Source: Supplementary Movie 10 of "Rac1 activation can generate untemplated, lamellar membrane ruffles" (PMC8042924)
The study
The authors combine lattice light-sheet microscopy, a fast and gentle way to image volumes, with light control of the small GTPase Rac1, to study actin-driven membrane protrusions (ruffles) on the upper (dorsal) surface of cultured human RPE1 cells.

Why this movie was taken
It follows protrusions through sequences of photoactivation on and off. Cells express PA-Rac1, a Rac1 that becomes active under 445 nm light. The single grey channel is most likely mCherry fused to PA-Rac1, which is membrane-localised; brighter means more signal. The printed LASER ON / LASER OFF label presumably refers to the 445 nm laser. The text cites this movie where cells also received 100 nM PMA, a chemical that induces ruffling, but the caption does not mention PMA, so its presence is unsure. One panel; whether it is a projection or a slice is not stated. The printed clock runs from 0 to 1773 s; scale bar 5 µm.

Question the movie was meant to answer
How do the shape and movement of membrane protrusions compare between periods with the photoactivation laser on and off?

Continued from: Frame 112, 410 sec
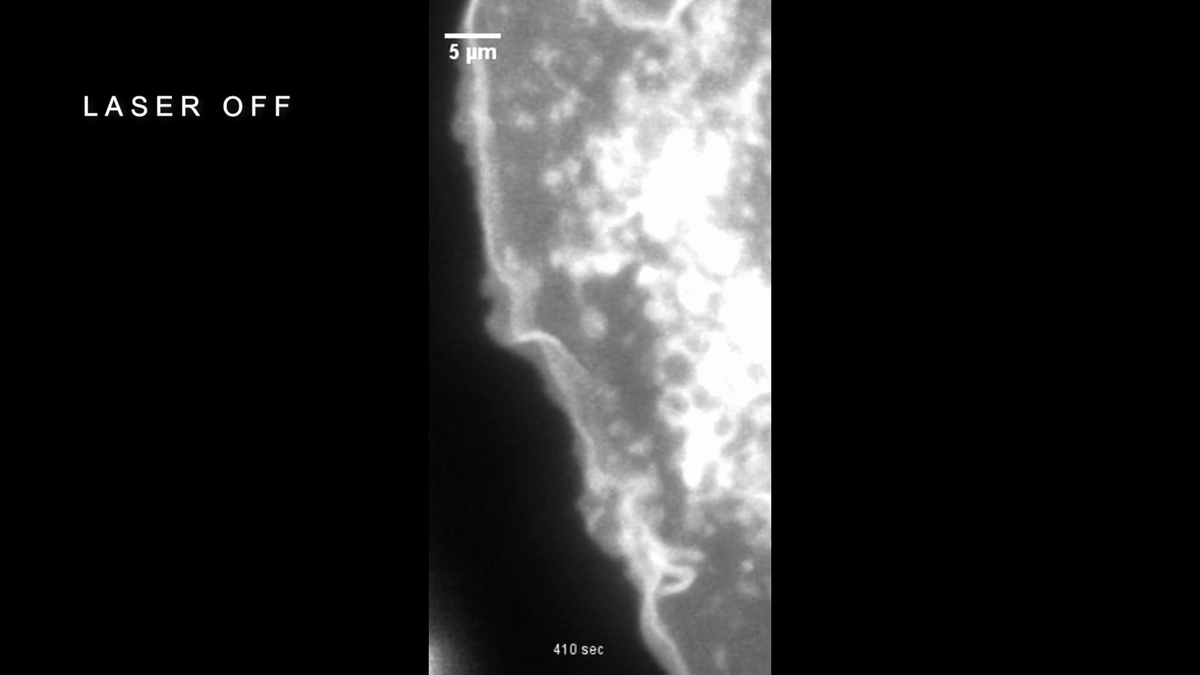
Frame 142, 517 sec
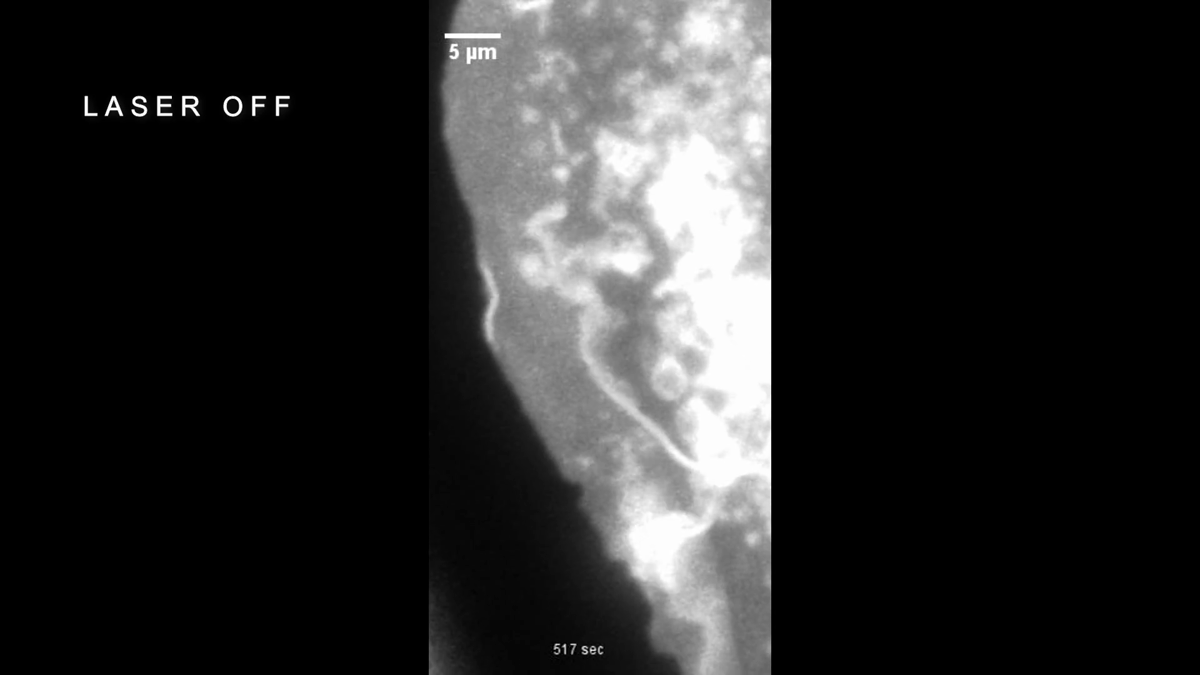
The cell now builds its broadest, smoothest lamellipodium so far, more than two minutes into darkness. The ragged fringes seen at 410 s expand as separate lobes until about 464 s, and the notches between them fill by 499–517 s, leaving one flat, nearly continuous sheet. Its edge advances only about 1–3 µm, while the marginal ridge behind it travels roughly 4–5 µm inward, approaching the macropinosome-like vesicles. This is direct evidence of rearward ruffle movement, at about 2–3 µm/min, a pace compatible with retrograde actin flow.

PA-Rac1 should have largely refolded, so endogenous Rac1, perhaps helped by PMA, probably sustains branched assembly; the preceding light pulse could still have primed it. The ridge's upper stretch breaks into short folds after 481 s, whereas its lower stretch stays sharp.

On the lower flank, the loop disperses by 464 s and a bright edge fold crumples into a dense patch by 517 s, with no clear sealed vesicle. A short bright rim at mid-margin suggests the new sheet is starting to lift there.

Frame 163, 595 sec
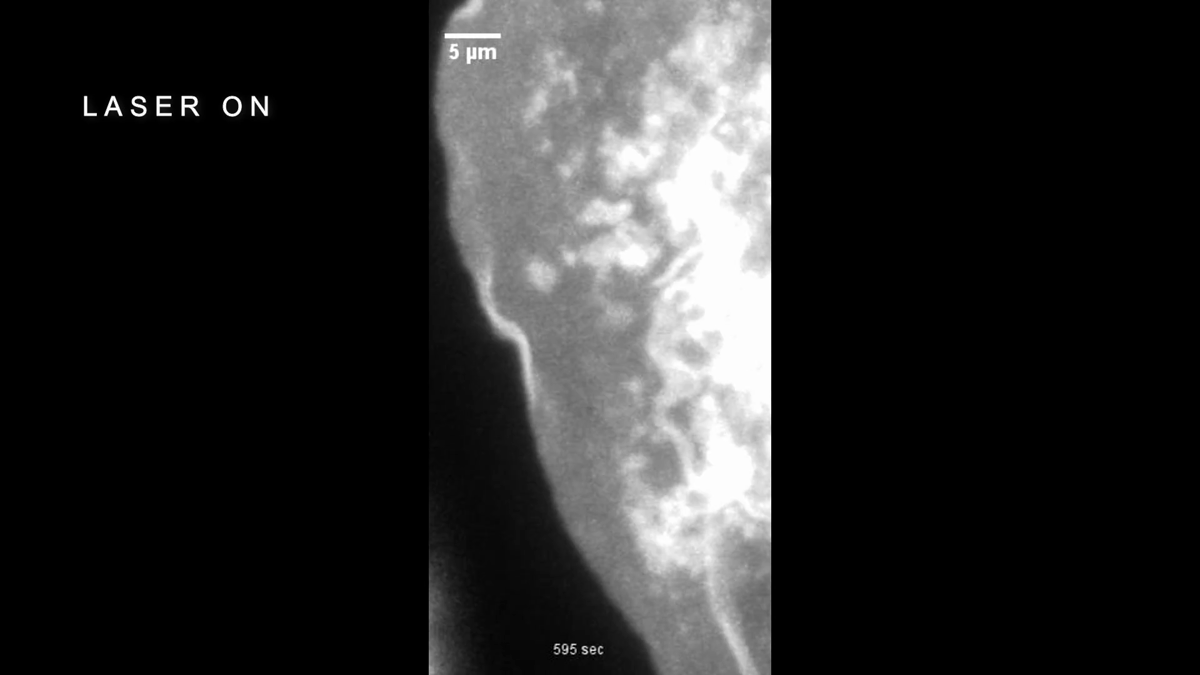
The cell keeps sweeping its old ruffle inward and spreads a smooth lamellipodium over the lower flank, the sheet forming mostly before light returns at 565 s. The ridge travels about 3–5.5 µm in 78 s, roughly 2–4 µm/min, with no clear change in pace when PA-Rac1 is reactivated. Retrograde flow was therefore probably already established. As the ridge reaches the macropinosome-like vesicles it wrinkles and merges with the bright interior, and the most obvious vesicle is lost in that signal by 595 s; whether they fuse is not shown.

On the lower flank, notches fill by about 559 s and the edge advances 1–3 µm, probably as separate Arp2/3-driven patches join. At mid-margin, the lifting seen at 517 s propagates: its bright rim roughly doubles to 12–13 µm, and the edge there draws in by about 2 µm. This fold began in darkness, but renewed Rac1 activity could help extend it.

Deeper in, a fold curls into a narrow loop by 559 s, then collapses by 595 s, so it probably never sealed.

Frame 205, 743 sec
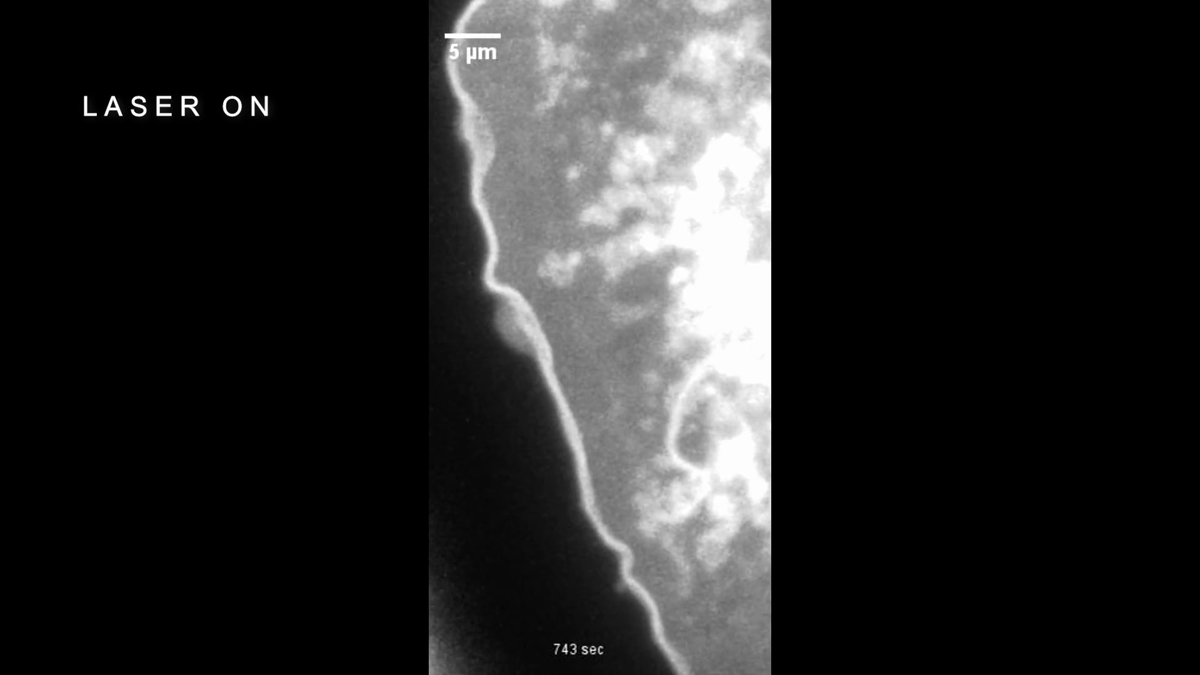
The cell now folds almost its entire visible margin into one continuous ruffle, about three minutes after photoactivation resumed. It gets there in two rounds. By 630–670 s ridges already line about three-quarters of the margin, including much of the upper edge, but by 690 s stretches flatten and spread again and only about 40% stays folded. From 719 to 743 s the ridge re-forms along about 95% of the flank, as the edge retreats about 1–3 µm. Retrograde flow probably lifts the smooth sheet back in many places at once. This repeats the long ridges of the previous light period, strengthening the idea that active Rac1 favours coordinated ruffles. The relapse under steady light suggests that local actin and adhesion cycles also set the timing.

Outside the mid-margin fold, a small lamellipodium emerges by 630–642 s and persists, so branched assembly continues during withdrawal.

Deeper in, a wavy ridge straightens by 642 s, then bows around a widening pocket into a C-shaped fold nearly 10 µm long. It resembles a macropinocytic cup, but remains visibly open at 743 s.

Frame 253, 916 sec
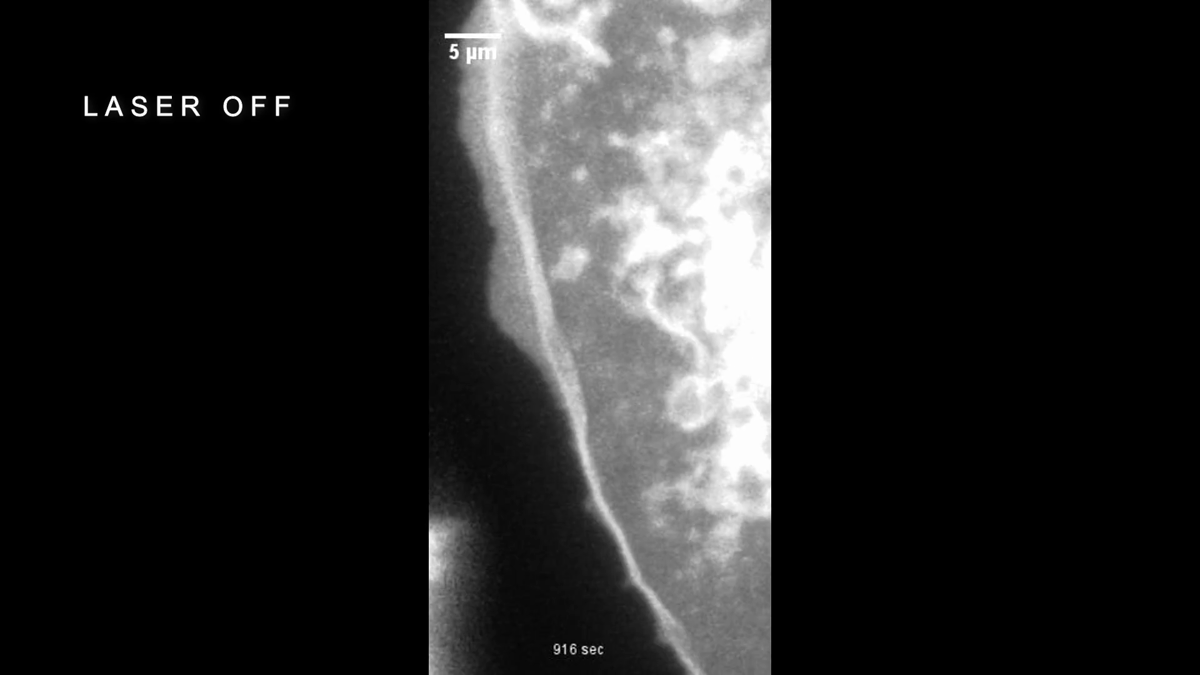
The cell releases its upper continuous ruffle from the edge and builds a fresh lamellipodium outside it, starting before the light goes off at 844 s. The edge ridge persists through 797 s while the mid-margin sheet narrows. By 827 s, still under photoactivation, the ridge broadens and fringes spread outside it. By 856 s, now dark, it is a wide veil; it then sharpens as the sheet outside reaches about 3–4 µm. The ridge moves only about 2–3.5 µm inward over the whole interval, roughly 1 µm/min, with about half or more of that already done by light-off. The outer edge barely advances, so actin assembly there probably roughly balances rearward flow.

This repeats the earlier ridge-then-sheet sequence, but its onset in light suggests an intrinsic actin cycle as well as Rac1 switch-off. The lower flank stays folded, so even shared illumination does not impose one state.

Deeper in, the C-shaped fold fills in by 827 s, then its remnant curls into a ring about 4 µm wide, still attached to a ridge: possibly a late macropinocytic cup, not proven sealed. Near the upper margin, a new dorsal ruffle emerges shortly before light-off and extends inward in the dark.

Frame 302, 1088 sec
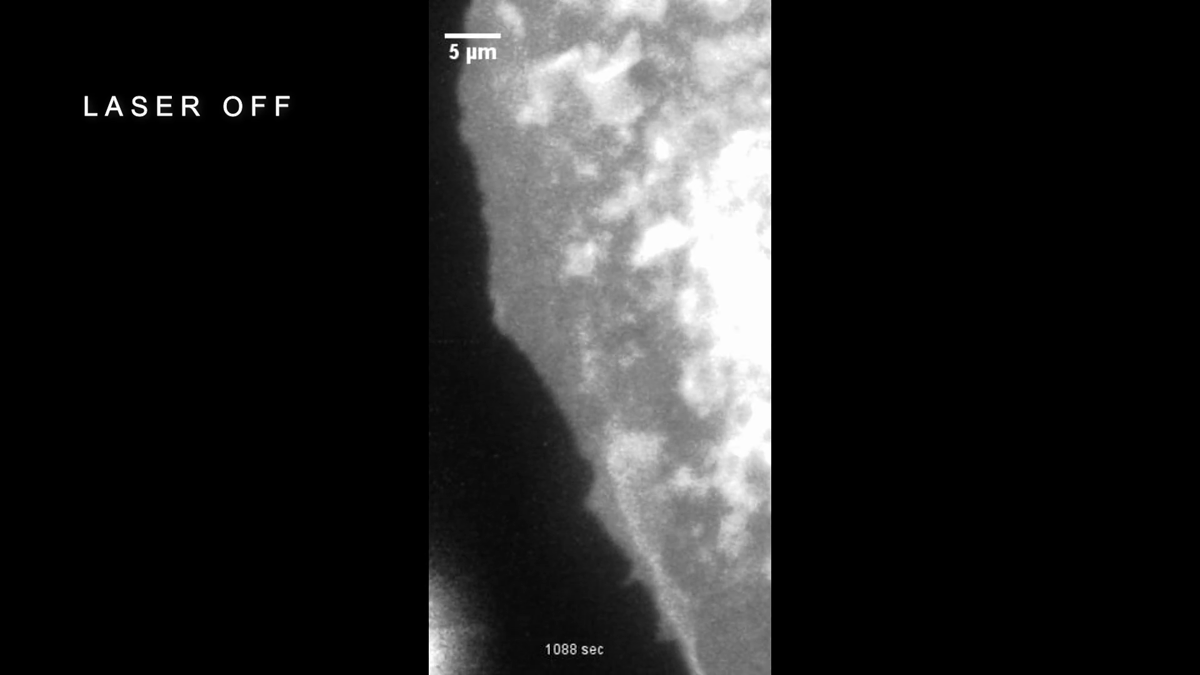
The cell finishes clearing its upper ruffle in darkness and leaves a broad, flat lamella that forms no new marginal ridge there, about 245 s after light-off. The ridge now travels faster than it did beside the edge, moving roughly 4 µm between 916 and 1029 s, about 2 µm/min. It broadens from 969 s into a veil 4–5 µm wide by 1029 s, then breaks up almost completely by 1059 s. It probably tilted rearward onto the dorsal surface and lost its actin support. It sweeps across the stationary bright spot, which stays in place, so the veil likely passed above it.

The outer edge smooths by filling its notch but otherwise barely moves, so it is maintained without obvious withdrawal. Falling PA-Rac1 activity may explain the absence of refolding, though earlier dark periods did produce ridges.

The lower flank lags behind: the upper end of its ridge broadens and dims into a patch as small fringes and spikes appear outside, but a thin ridge still runs below it at 1088 s. Deeper in, the earlier ring loses its dark centre by 940 s, while the neighbouring fold curls into a ring by 999 s and fills in by 1029 s. Neither shows sealing. The upper dorsal ruffle fragments into patches.

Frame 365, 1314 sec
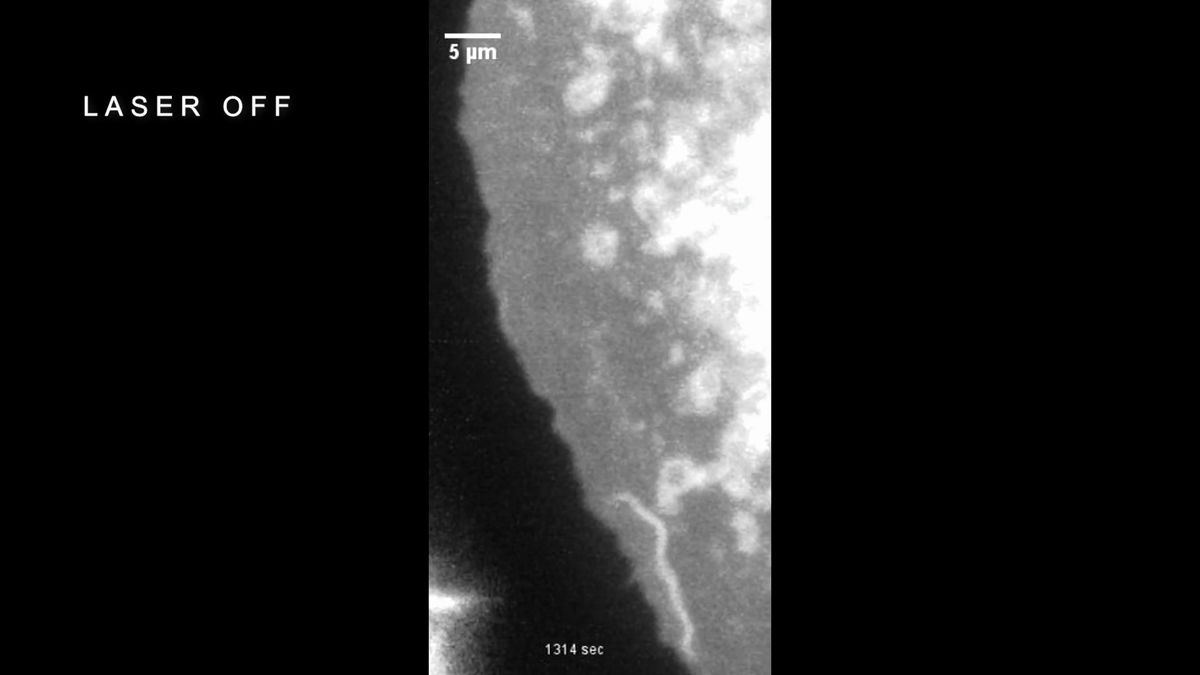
The cell quiets its upper surface about 470 s into darkness but still makes a strong local ruffle on the lower flank. The upper margin stays a broad, flat lamella with only minor edge fluctuations, as expected if declining PA-Rac1 activity reduces refolding. The quiet is not cell-wide: in the companion 3D movie, which appears to show this cell, the margin just beyond the upper end of this view keeps a ridge at this stage. The upper dorsal ruffle briefly reassembles into a bent ridge by 1130–1166 s, then disappears by 1201 s, leaving a compact, rounded patch.

The upper part of the lower-flank ridge gathers into a ring-like knot by 1166 s, then a sharp fold extends down from it, about 16 µm long at the end. Endogenous Rac1 probably sustains it, so long, smooth ridges do not require ongoing photoactivation. Unlike earlier ruffles, it hardly travels inward after 1237 s, perhaps because retrograde flow has slowed.

By 1314 s it has separated from the dark-centred knot, a plausible macropinosome but still joined to interior membrane. The "stationary" bright spot rounds up and drifts about 2 µm inward.

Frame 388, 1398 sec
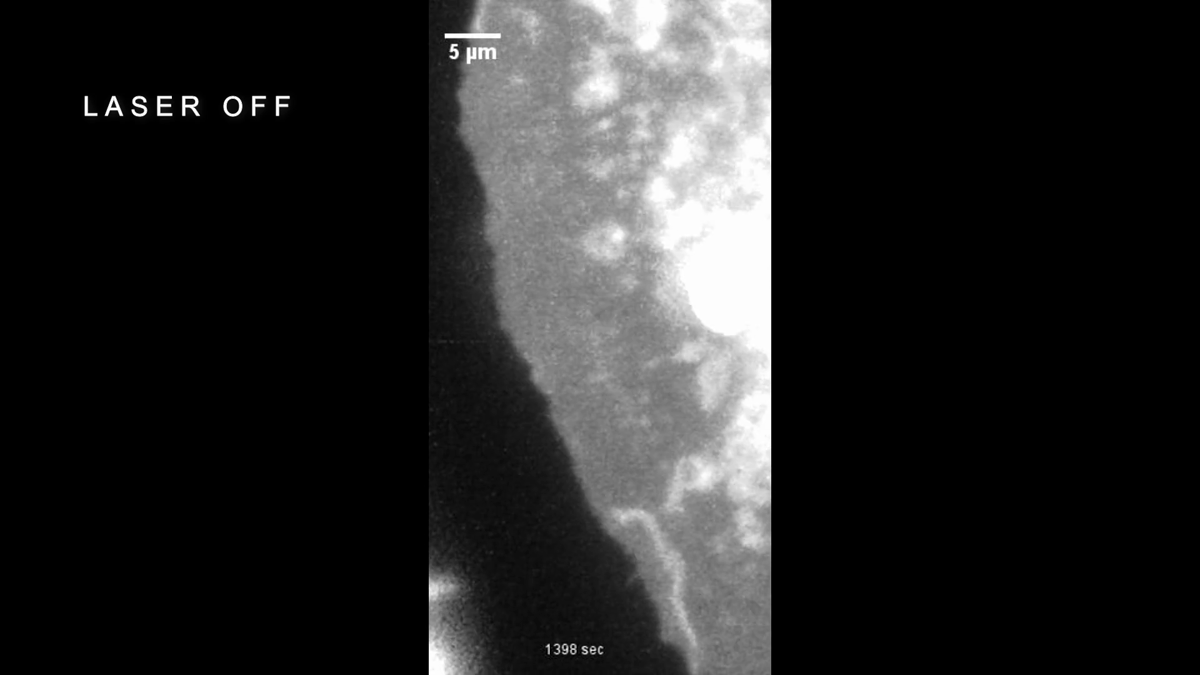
The cell lets its last strong ruffle slacken while the rest of its margin stays flat, now at least 540 s into darkness. The lower-flank ridge buckles into waves by 1344–1356 s, straightens again by 1380 s, then broadens and dims by 1398 s, probably as it tilts over or loses branched actin. Its middle moves inward only about 1 µm, well below the 2–4 µm/min of earlier ruffles, supporting slower retrograde flow. A small edge spike persists outside it, and no broad new lamellipodium forms there.

Along the upper margin, membrane fluctuates without refolding, consistent with low Rac1 signalling. The knot shifts about 1–2 µm inward but keeps its tail, so a sealed macropinosome remains unproven. The rounded patch farther up loosens and dims.

Between 1380 and 1398 s, a very bright, smooth-edged body appears over the interior. Its rounded outline is unlike a ruffle; it could be a bleb or material drifting into view, and its origin is unclear.

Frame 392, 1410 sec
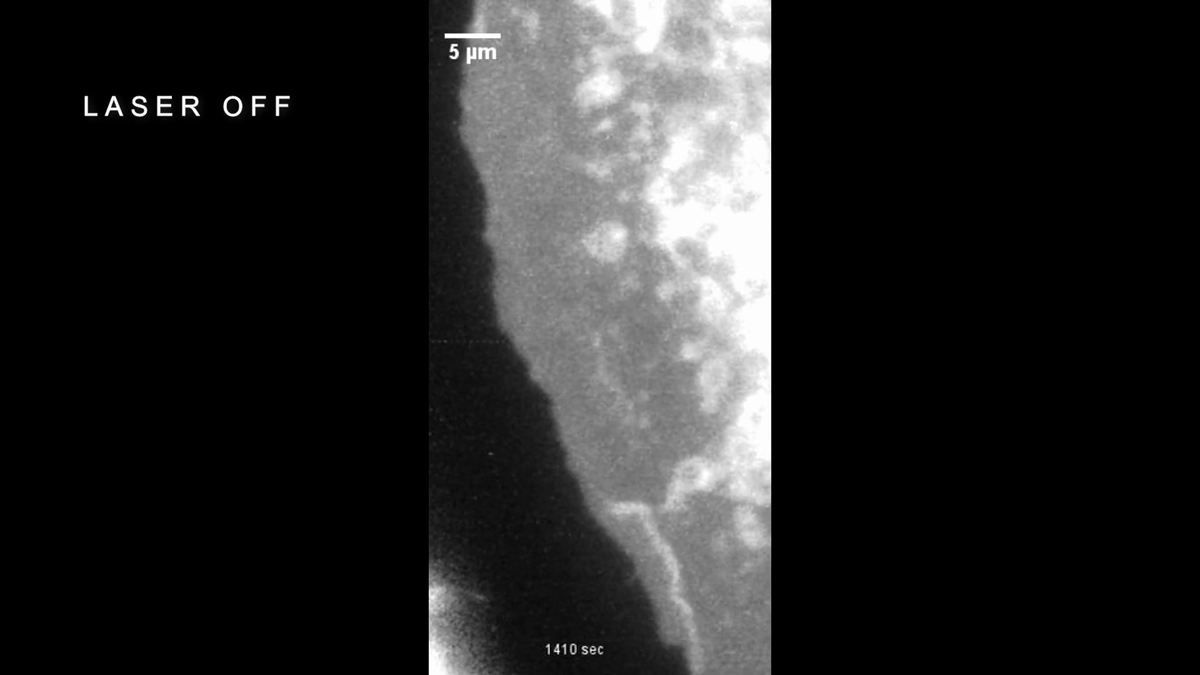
The cell's own membrane barely changes over these 12 s, still in darkness. The very bright body moves roughly 4–6 µm across the interior within 6 s, taking on a pointed end, and is gone 6 s later, leaving the lamella and free edge beneath it intact. Ruffles here travelled at 2–4 µm/min, more than ten times slower, and blebs usually stay anchored and take longer to retract. It is therefore most likely a detached cell fragment or other fluorescent material drifting above the cell, which makes a bleb or a Rac1 response unlikely.

The lower-flank ruffle persists, its ridge becoming thinner and better defined, so the broadening at 1398 s was not the start of its final collapse. Some branched actin probably still supports it, with little inward movement. The knot keeps its dark centre and tail, which now almost touches the ridge's upper end. The rounded patch becomes more compact again, while the upper margin stays flat.

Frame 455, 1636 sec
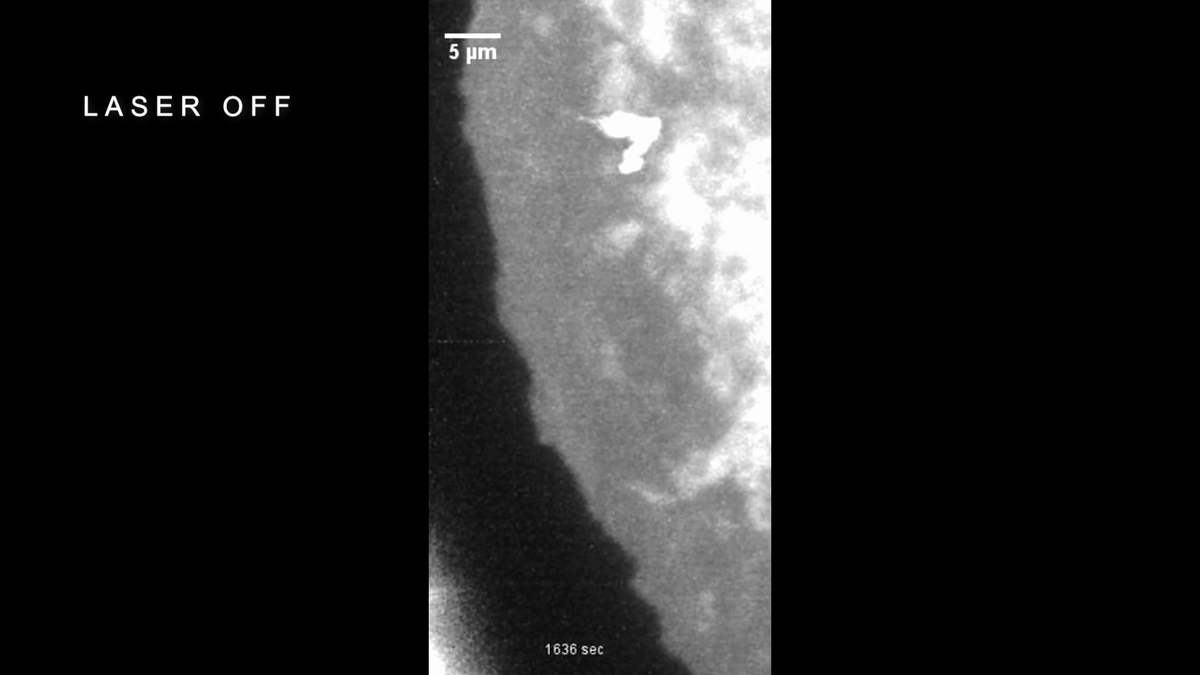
The cell dismantles its last strong ruffle and leaves the lower flank almost as flat as the upper margin, about 790 s into darkness. The ridge stays sharp at 1451 s, broadens by 1487 s and breaks by 1523 s. Its lower part then disappears, while its upper part bends inward and meets the knot's tail by 1558 s, fading to a thin strand by 1636 s. Branched actin is probably disassembling faster than it is replaced. This comes far too late to reflect PA-Rac1 refolding alone, so endogenous Rac1 activity may also be waning.

The knot's dark centre becomes indistinct by 1636 s; it could have filled in or shifted in focus, so this does not settle whether it is a macropinosome. The rounded patch shrinks and dims. The free edge keeps small steps and advances locally by up to about 2 µm without refolding, so modest actin assembly outlasts ruffling.

A very bright, irregular body appears over the interior between 1624 and 1636 s; like the earlier one, it is probably drifting material.

